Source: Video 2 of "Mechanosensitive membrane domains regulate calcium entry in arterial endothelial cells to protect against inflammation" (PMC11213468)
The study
The authors grow human aortic endothelial cells (HAECs) as confluent monolayers in flow chambers, expose them to unidirectional laminar flow, and ask how sustained flow affects the organisation of the plasma membrane and signalling in these cells.

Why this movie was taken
It is part of the basic description of calcium in flow-conditioned cells. The HAECs express the calcium reporter GCaMP (GCaMP5g plasmid; green, brighter when free intracellular calcium rises). They had been under high laminar flow (20 dynes/cm2) for 48 hours, so they are elongated and aligned with the flow, and flow continues during filming. No drug is described for this recording. Single panel, live fluorescence imaging; the methods give one image every 3 s, and the recording covers 15 min. No clock is printed and the flow direction is not marked in the frames seen. The thin white outline marks one cell the authors chose for analysis. Scale bar 50 µm.

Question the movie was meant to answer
Does calcium change over time in these cells under continued flow, and if so, in which cells and where within a cell?

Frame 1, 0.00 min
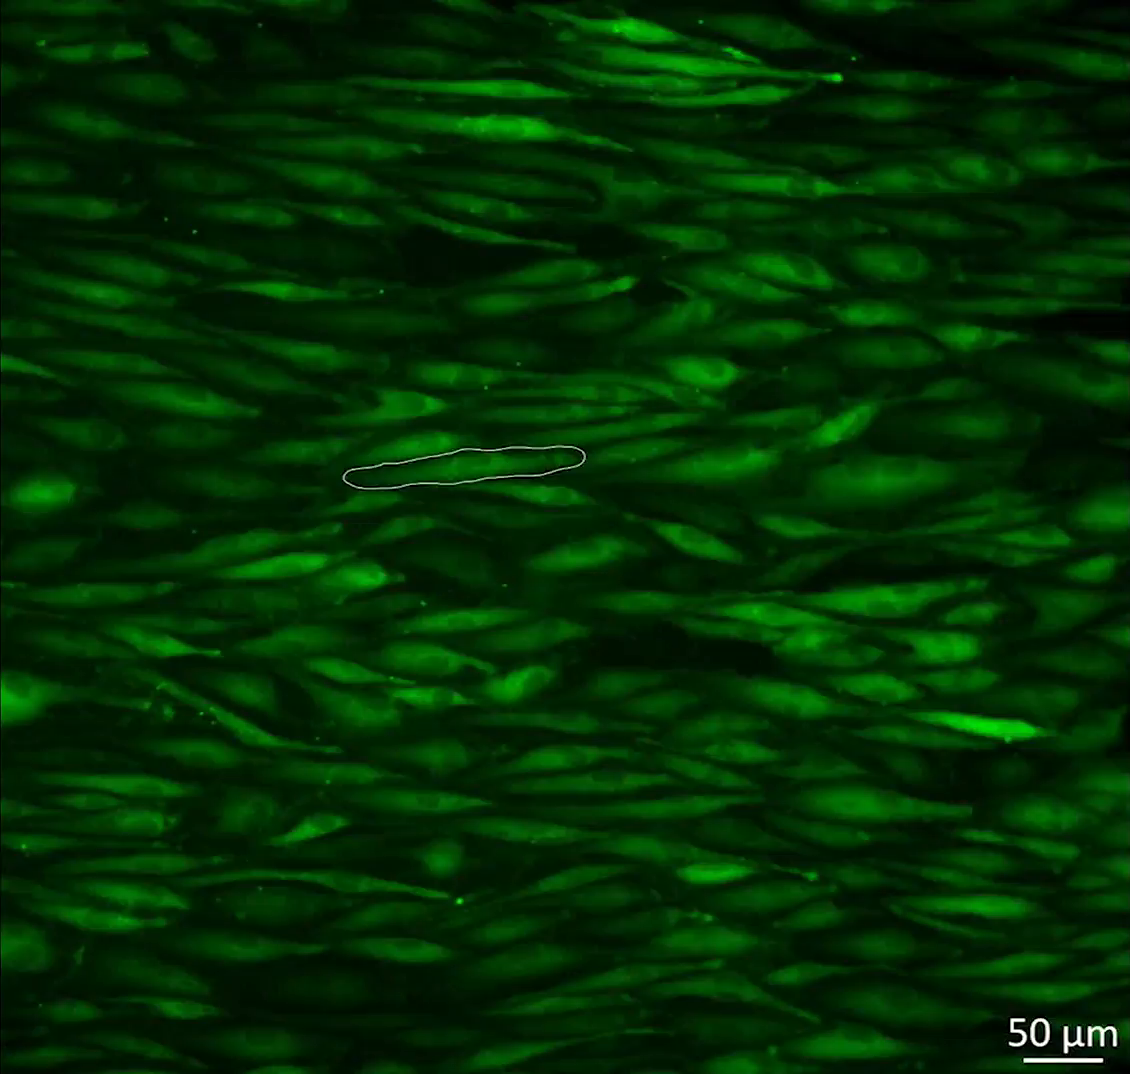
These aortic endothelial cells have adapted to two days of high laminar flow. Nearly all are drawn out into spindles lying along one shared axis, as the lining of a straight artery does; the outlined cell is roughly 150 µm long and only about 20 µm wide. Such cells keep cytosolic calcium low by pumping it out or into the endoplasmic reticulum. In other endothelial work, shear raises it through Piezo1, TRPV4 or ATP-gated P2X4 channels and through IP3-driven store release, and the rise feeds eNOS and other signalling. Flow onset typically gives a large transient, so the question here is whether calcium still moves after 48 hours of unchanging force, and whether any signal fills a cell or starts at one end.

At this moment most cells probably sit near resting calcium, with dim to moderate GCaMP signal spread through the cell body. One spindle cell in the close-up is far brighter than its neighbours, perhaps caught in a calcium rise, but it could simply carry more reporter, since plasmid expression varies between cells. Cell thickness also affects brightness, so brighter cell centres do not yet mean local calcium. The very dark patches may be weakly expressing cells or gaps. Only change within the same cell over time can separate these.

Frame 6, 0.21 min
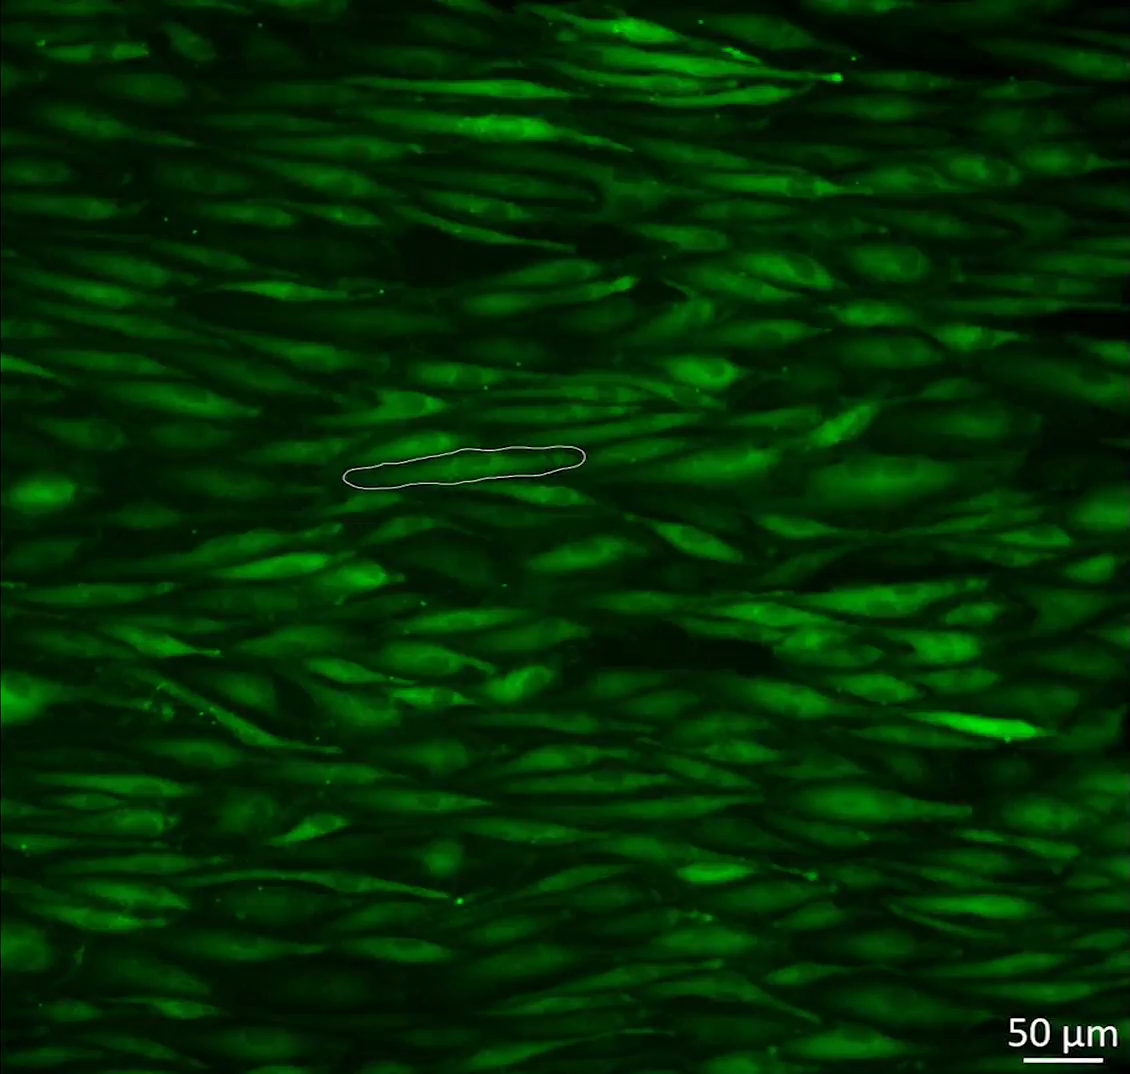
The endothelial cells cannot yet be judged for calcium change, because the movie has so far held a single image of them. New images replace the old one only about every 15 s, so the even, moderate GCaMP signal in the outlined cell and the steady brightness of the very bright spindle show one moment, not 12 s of stability. That moment still argues against one extreme: no broad group of neighbouring cells is lit together, as a wave passing through the layer would leave it.

In other endothelial work a calcium transient often lasts tens of seconds, so images 15 s apart should catch many events but miss short ones and blur their order. Resting calcium is probably held low by pumps and stores that balance whatever leaks in through flow-sensitive channels, but only the next images can test this. Heavy reporter expression and a sustained calcium rise both remain open for the bright spindle. This image serves best as the first reference for each cell.

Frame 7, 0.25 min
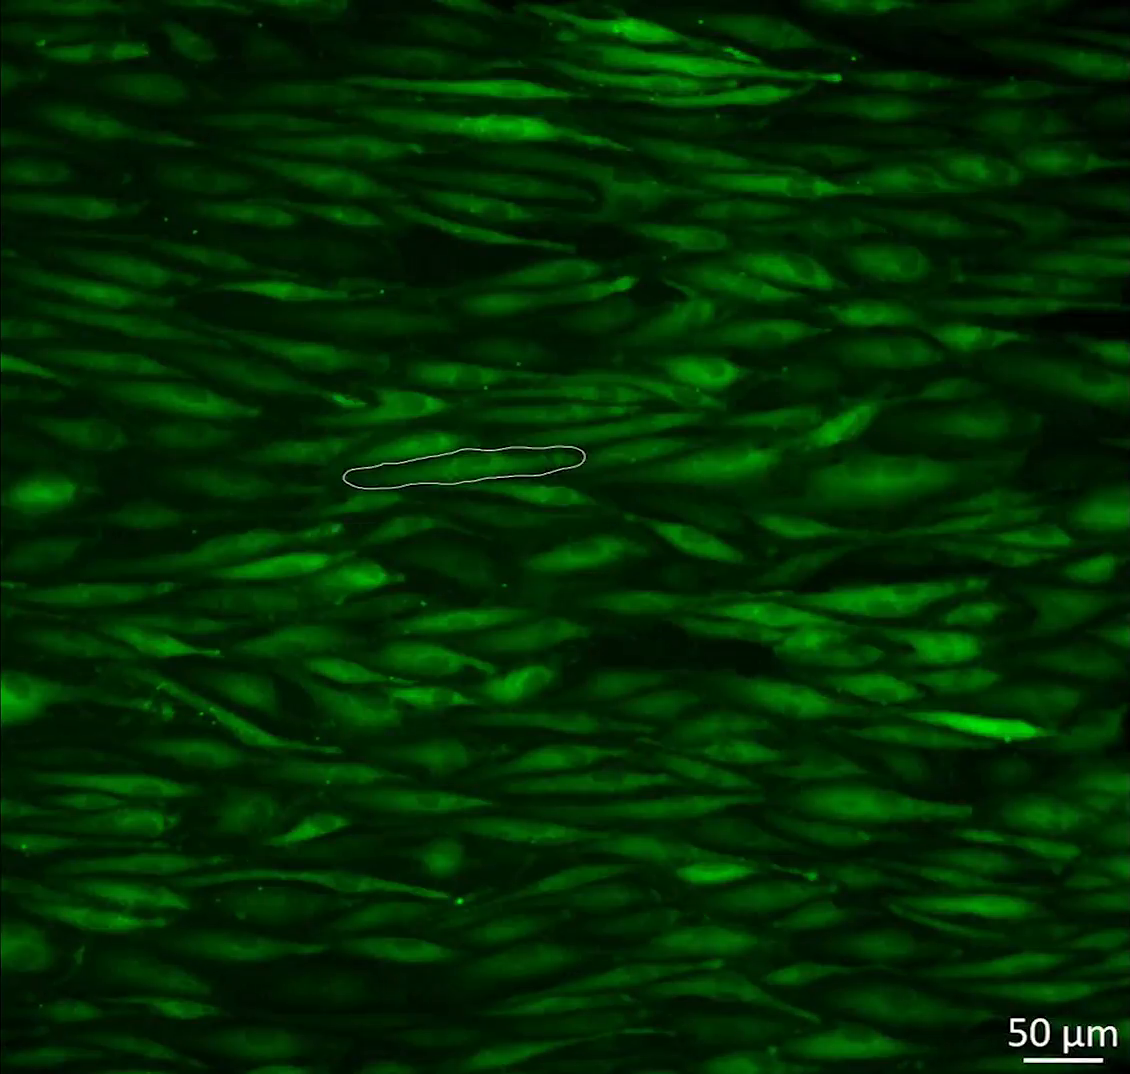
One cell now raises calcium at only one of its ends. Between two images about 15 s apart, a GCaMP-bright streak roughly 20 µm long appears at the tapered tip of a dim spindle cell, where it meets the blunt end of a neighbour near the outlined cell. The rest of that spindle stays dim, and so do the cells around it. Heavier reporter expression cannot explain so sudden a rise in one spot. Meanwhile the end of another dim cell elsewhere, lit in the first image, has gone dark, which suggests a second local rise just ending.

Channels or IP3 receptors clustered at that tip probably opened, while buffering and pumps keep the calcium from spreading, at least so far. In other endothelial work, flow-triggered calcium entry starts at caveolae-rich edges where ATP is released, then crosses the whole cell as a wave (PMC6297820); a similar site is plausible here, but without the wave. In the authors' companion view of the outlined cell, the end facing the same way as this tip is marked downstream. Passing material is not excluded until the site fires again. The outlined cell remains at baseline.

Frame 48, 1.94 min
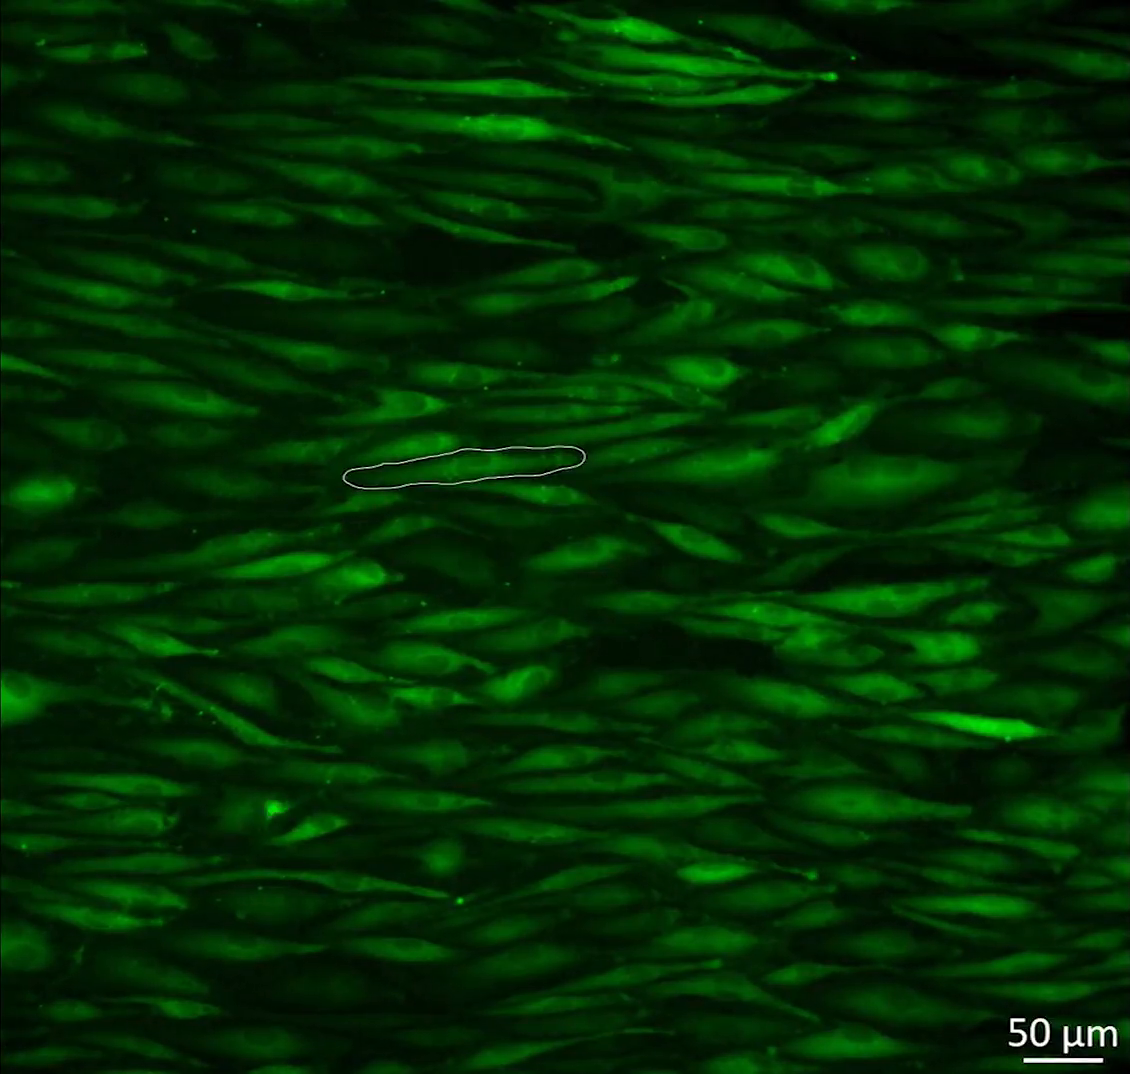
The endothelial cells are firing brief calcium signals confined to one end of a cell, in scattered cells and sometimes two at once. The tip streak seen at 0.25 min was gone in the next image, about 15 s later, and never filled its cell. Near 1.0 min the outlined cell lit up at its downstream end, to about 1.5 times its resting signal, while its body stayed at baseline; that end was dim again by 1.24 min. Another tip lit at 1.24 min and two distant tips at 1.49 min. Now a compact GCaMP flash, roughly 10 µm across, sits at the end of a dim cell well away from the outlined one, while a weaker one glows at another cell's end.

Recurrence at cell ends, including that of the outlined cell, argues better against drifting material. Where the owner can be read, the active ends face the same way along the shared axis, which fits flow-set polarity. Probably clustered channels or IP3 receptors open there briefly, and pumps and buffers clear the calcium before it spreads. The constantly bright spindle is unchanged, which further favours heavy reporter expression.

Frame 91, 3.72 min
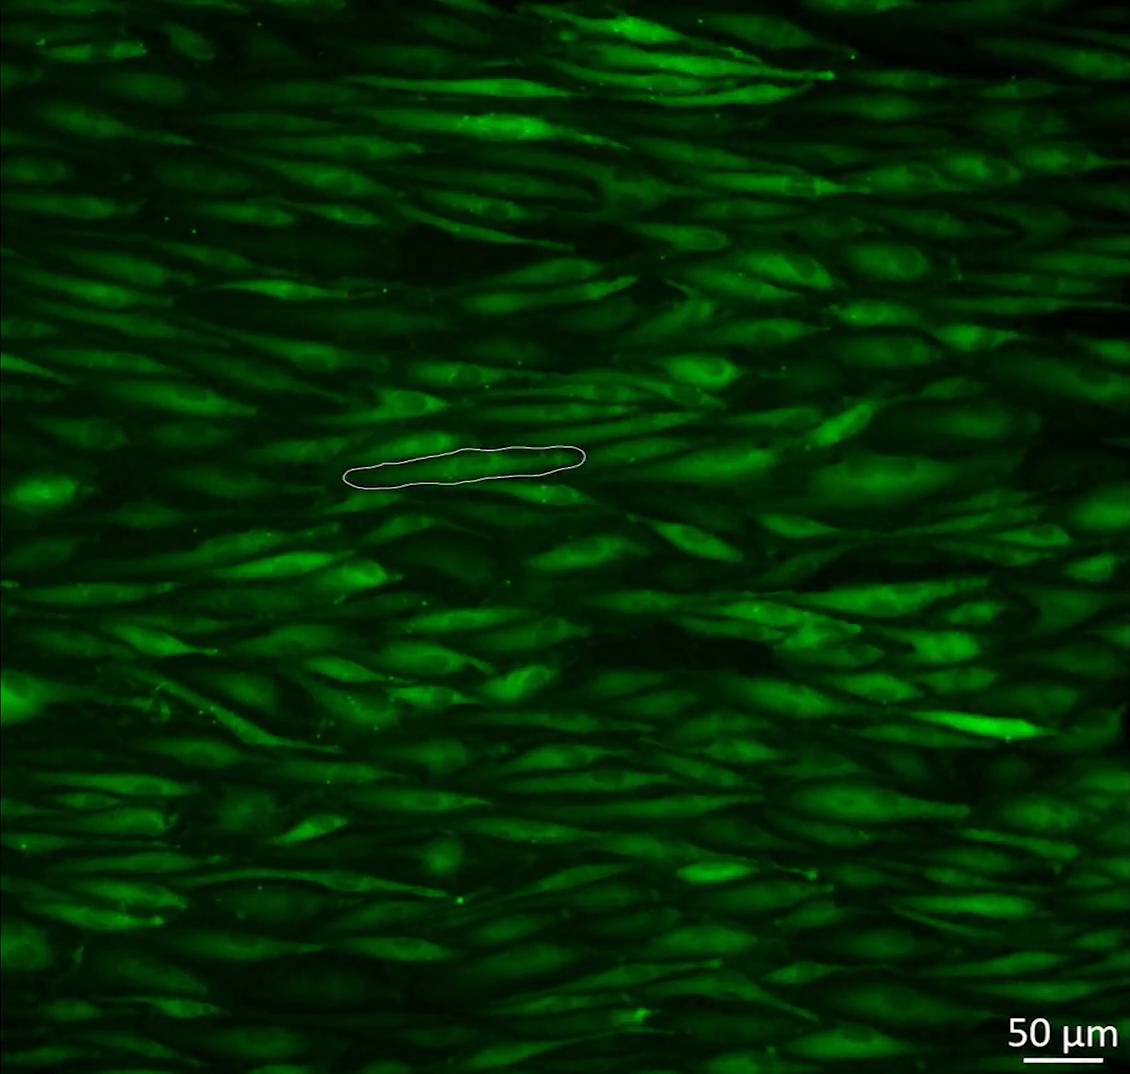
The endothelial cells reuse the same ends for their brief calcium signals, while the monolayer as a whole stays at baseline. The compact flash seen at 1.94 min had gone by the next image. At 2.23 min GCaMP rose at a cell tip that had already fired at 1.49 min, and it lingered weakly into the next image. At 2.48 min a tip beside the constantly bright spindle lit; it fired again, more weakly, at 3.47 min, when the tip seen at 0.25 min also brightened faintly. Between about 2.7 and 3.4 min no clear flash appears. Now a new flash with a faint streak beside it lights the end of a dim spindle, a smaller one lights another tip, and the 2.23 min site glows weakly once more.

Return to the same spots favours fixed, specialised sites over passing material. Unsynchronised firing under constant flow suggests that shear keeps these sites excitable while local channel opening, ATP release or store refilling sets the timing. The outlined cell shows at most a faint rise at its active end near 2.23 min, so strong pulses there can be minutes apart, although flashes shorter than the roughly 15 s between images could be missed.

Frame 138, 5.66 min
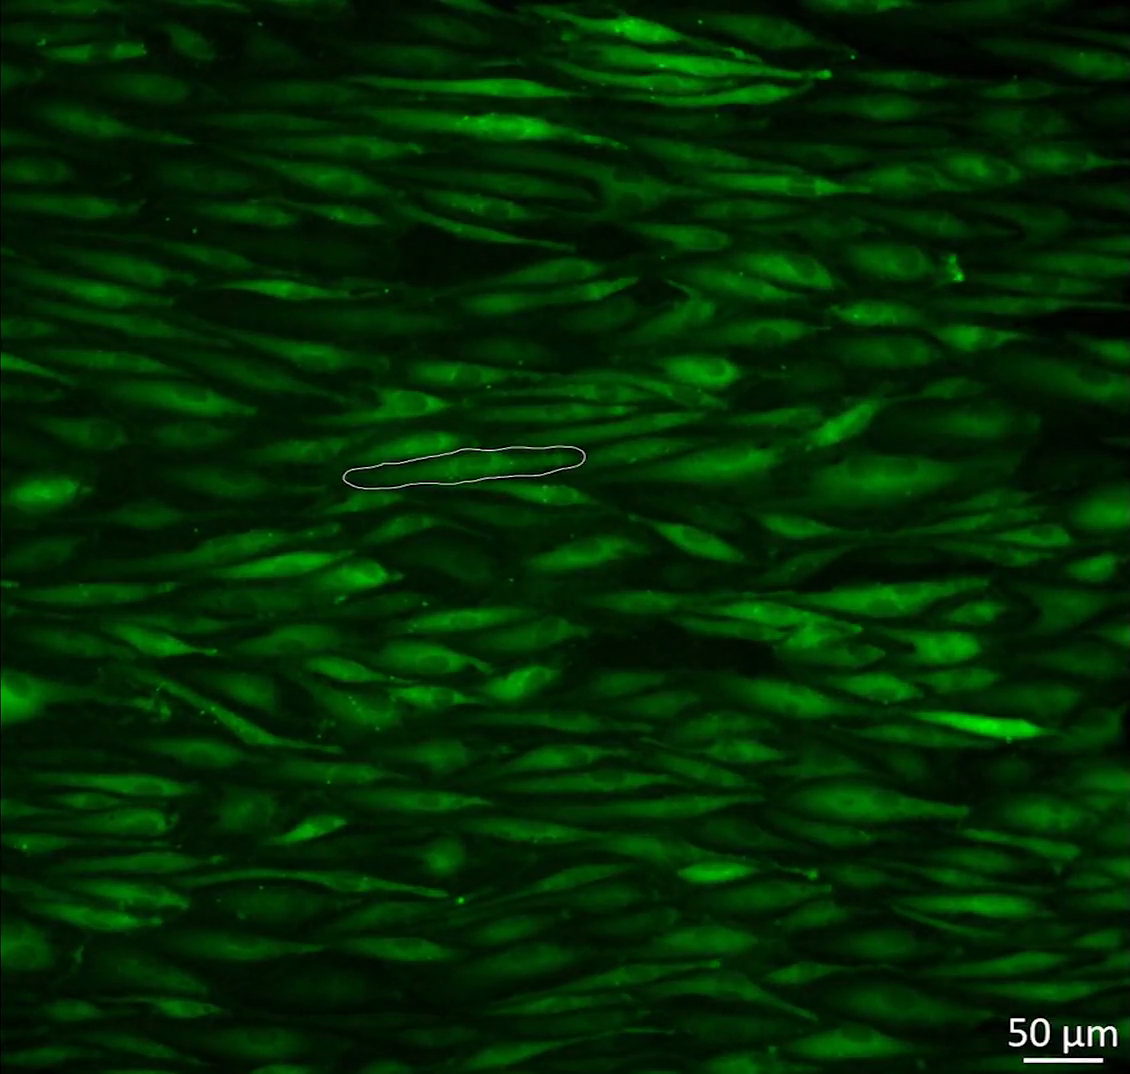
The endothelial cells keep firing from ends that have fired before, and the outlined cell is one of them. At about 5.0 min GCaMP brightens over roughly 14 µm at its downstream end, to about 1.6-1.9 times the resting signal, while its middle and opposite end stay at baseline. The end is dim in the images before and after, so this pulse lasted under about 30 s. With the 1.0 min event, strong pulses here were about four minutes apart, though brief ones could have been missed.

The 3.72 min flash was gone by 3.97 min. The tip that fired at 1.49 and 2.23 min flashed again at 4.21 min, and the cell end that glowed faintly at 1.94 min lit strongly at 4.71 min. Another spindle tip lit alongside the outlined cell at 5.0 min, and a compact, irregular patch now glows at a further cell's end while one of the 3.72 min tips fires again. None visibly spread to a neighbour, which argues against a travelling ATP or gap-junction wave. Each end probably has its own trigger, perhaps clustered flow-sensitive channels with local ATP release; the reporter cannot tell entry from store release.

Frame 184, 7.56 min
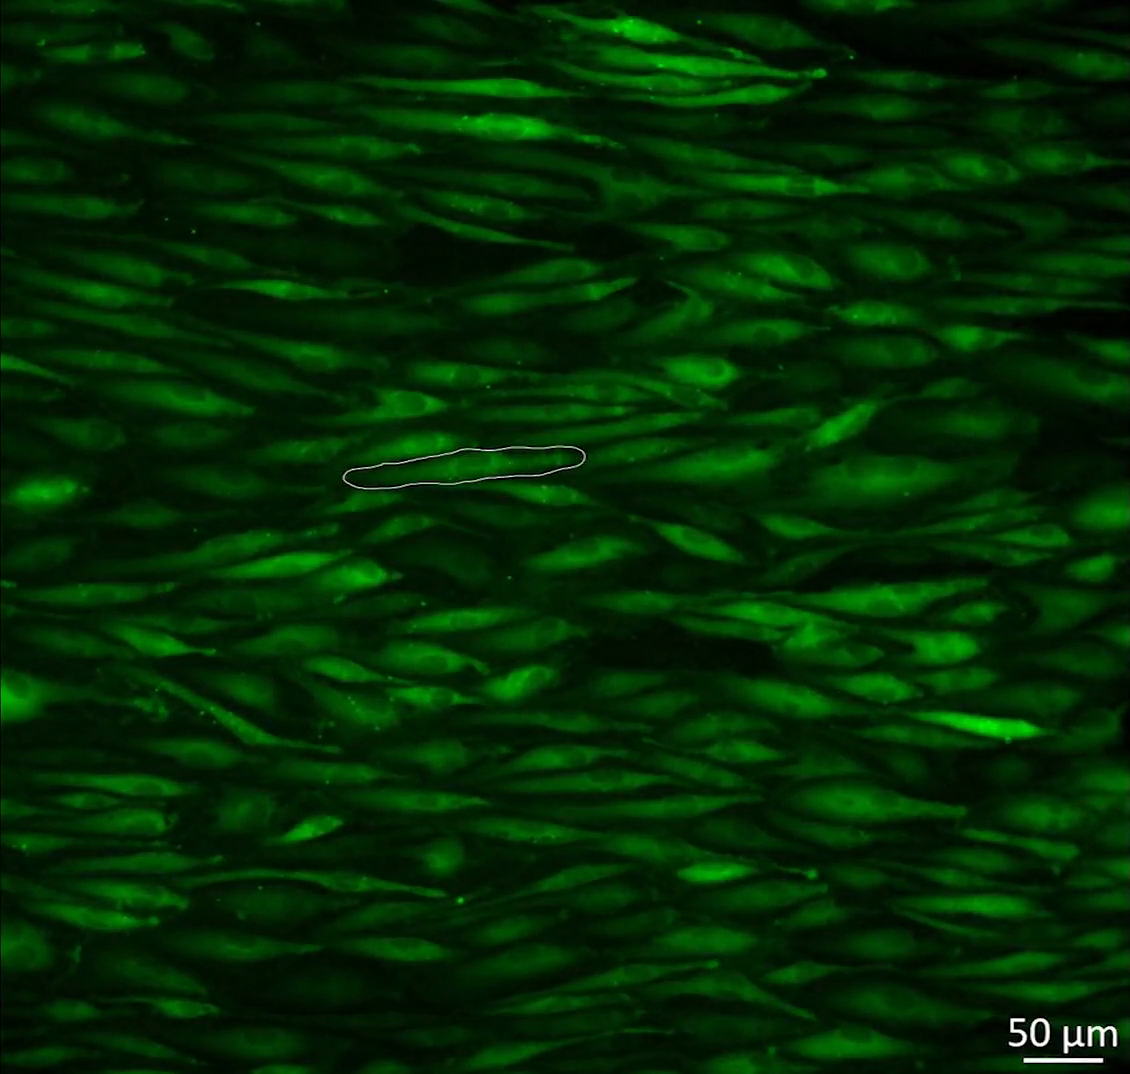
The endothelial cells spend most of this interval near resting calcium, with one clear local signal. The irregular patch that glowed at a cell end at 5.66 min is gone in the very next image, so that rise was cleared without filling its cell or recruiting a neighbour. At about 6.2 min GCaMP nearly doubles at the tapered tip beside the constantly bright spindle, over roughly 14 µm, and is back at baseline in the next image. This is the same tip that fired at 2.48 and 3.47 min, and now the strongest of its three pulses, so the site has not run down.

From about 6.45 min until now no clear flash is visible anywhere in the monolayer. Steady flow therefore does not set a regular rhythm across the cells; probably each site fires when local channel opening, ATP or store filling crosses a threshold, and by chance few are ready at once. The outlined cell shows no clear new pulse, consistent with long rests, although events shorter than the roughly 15 s between images could have been missed.

